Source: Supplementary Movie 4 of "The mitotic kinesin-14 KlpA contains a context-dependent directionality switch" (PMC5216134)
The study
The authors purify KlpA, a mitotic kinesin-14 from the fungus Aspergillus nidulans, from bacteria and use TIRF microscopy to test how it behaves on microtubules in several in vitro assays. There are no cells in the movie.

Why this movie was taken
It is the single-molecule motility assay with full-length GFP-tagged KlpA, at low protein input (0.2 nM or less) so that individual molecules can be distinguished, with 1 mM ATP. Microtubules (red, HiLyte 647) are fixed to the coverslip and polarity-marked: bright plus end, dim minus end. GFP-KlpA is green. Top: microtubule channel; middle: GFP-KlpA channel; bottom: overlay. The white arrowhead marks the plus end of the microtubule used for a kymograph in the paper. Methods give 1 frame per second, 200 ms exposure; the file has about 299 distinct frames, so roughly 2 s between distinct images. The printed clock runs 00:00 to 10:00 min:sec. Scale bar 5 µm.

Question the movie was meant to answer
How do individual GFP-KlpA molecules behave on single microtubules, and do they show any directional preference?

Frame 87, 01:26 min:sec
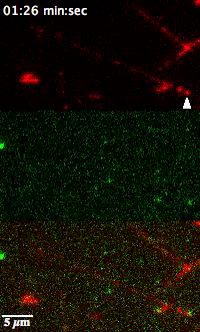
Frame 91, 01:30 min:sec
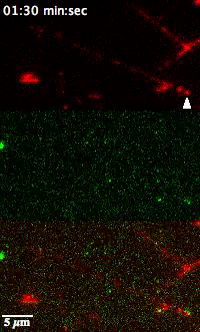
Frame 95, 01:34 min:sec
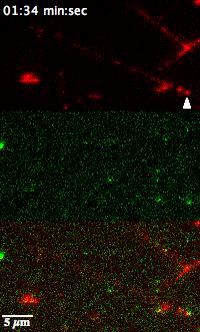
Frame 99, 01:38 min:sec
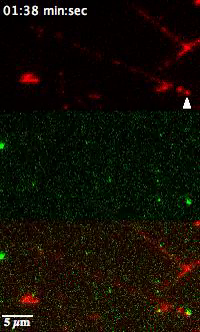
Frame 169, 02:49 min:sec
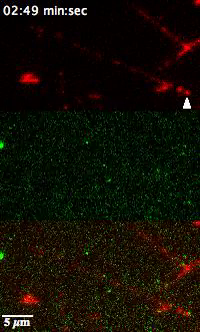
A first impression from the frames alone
KlpA is retained at the plus end with ATP and is loaded at least partly by walkers. Frames: the tip is occupied for most of the first 5:43. Its signal rises when walkers arrive at about 1:35 and 2:55, and weak signal appears at an empty tip at 8:12. Residence looks variable: about ten seconds after 8:12, but half a minute or more in other episodes. Inference: a motor that reaches the last tubulins does not simply step off; its heads or tail may hold the end while stepping is blocked. Refills at 4:12 and 8:29 have no visible approach, so direct landing may add to it. A minus-end-type motor held at plus ends could focus or crosslink spindle microtubule ends, but the movie does not test that.

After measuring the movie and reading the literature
Motor signal lingers at microtubule plus end
On one microtubule, the end toward which a fungal motor walks carries motor signal for minutes and brightens at 4 of 6 walker arrivals, which fits the plus-end accumulation that the source paper already reports, plots and explains.

KlpA is a kinesin-14 that walks toward the plus end of a single microtubule. Does it stay when it gets there, and do walkers supply what is seen at the end?

What went against the reading comes first. An automatic detector found six walker arrivals at the one marked end; four coincide with a rise of tip signal and two do not. Of ten tip rises, six have no detected arrival. A stationary spot away from this track rises at the same six times (p = 0.007) at least as clearly as the tip (p = 0.02), though three other spots do not. Tip rises of 60-83 units exceed the brightness of walkers, 22-44 units. So walkers loading the tip is the likelier reading here, not a demonstrated one.

What is seen is clear. After correcting drift in the green channel (red is a frozen image), the end is occupied in frames 1-341, essentially empty to 489, and occupied again at the same place in 490-503 and from 505 on. The refill at 490 follows a walker to an empty end, the strongest single event.

How long one molecule stays cannot be read off. Spots stuck to the glass last 528 s or more, so a persistent spot alone does not prove retention by the microtubule end. Whether heads or tail hold it is untested, and the cap is artificial, made with GMPCPP and NEM-tubulin.

Two other full-length movies support accumulation: at high input the tip pool grows while the lattice stays flat, and plus ends are bright in Movie 9. The tailless movie has no such growing pool, but its signals linger at plus ends for up to 149 s, so it does not settle whether residence needs the tail.

None of this is new. The authors report accumulation in Fig. 2b,c, propose that the tail holds splayed protofilaments as in Kip3, and argue that motor activity is needed to reach the end because isolated tail coats whole microtubules. The leftmost kymograph of Fig. 2c is this same microtubule, with the tip line ending and returning. They also suggest that KlpA could reach the spindle midzone by itself. What I did not find in print is a tip dwell time or an arrival-by-arrival count, and one end with six detected arrivals cannot supply them.

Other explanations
1. Coincidence or unrelated flicker. For: D rises at the same arrivals (p = 0.007); 6 of 10 tip rises have no arrival; only 4 matches. Against: empty tip filled as a walker reached it; fast fluctuations of tip and stuck spots are uncorrelated (r -0.09 to 0.01), so no shared lamp or focus cause was found. About 35% for the arrival link.
2. Motor stuck to glass or an aggregate at the tip from frame 1. For: stuck spots A (528 s, one-step loss) and B (all 597 s) last longer than the tip's first episode (341 s). Against: the same site refills after 148 s. About 30% for a share of frames 1-341.
3. Direct landing or unseen dim walkers. For: the rises without arrival. About 50% as a contributor.
4. The tip is no different from lattice or other ends. For: a faint stationary spot at the minus end lasts about 300 s. Against: it is about 20 against a tip median of 93 units, and three lattice sites are occupied 6-12% (one next to the tip 42%). About 15%.
5. Trapping by the artificial cap of GMPCPP and NEM-tubulin. For: tailless signals also linger at plus ends, up to 149 s. Untested. About 25% as a contributor.

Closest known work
Nearest: PMC5216134 (source, opened): same motor, movie, finding and explanation; it lacks only tip dwell times and per-arrival counts, and nothing biological is left as new. PMC11055046 (opened in passages): model in which slow tail release at an end makes a kinesin-14 mutant accumulate, stated for minus ends in overlaps. PMC3213134 (opened in passages): kinesin-8 Kif18A needs its non-motor tail for processivity and plus-end accumulation; other family. Abstract only: PMC6028548 (Kif18b accumulates at growing plus ends by a non-motor region) and PMC5383399 (KIF21B accumulates at plus ends).

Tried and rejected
Repeated frames: no sign. Shared lamp or focus flicker: tip and stuck spots uncorrelated. Drift bringing another spot to the tip: corrected. Hand-picked arrivals (p = 0.026) replaced by an automatic detector. Arrival link as specific to the tip: failed, D shows it too. Step size matching one walker: failed. Second plus end in the field: 44% occupied but weak (4-38 units in most of the movie) and at a microtubule crossing. Tailless plus ends as a clean negative: failed, 41-81% occupied against 34-69% on lattice, input not matched.

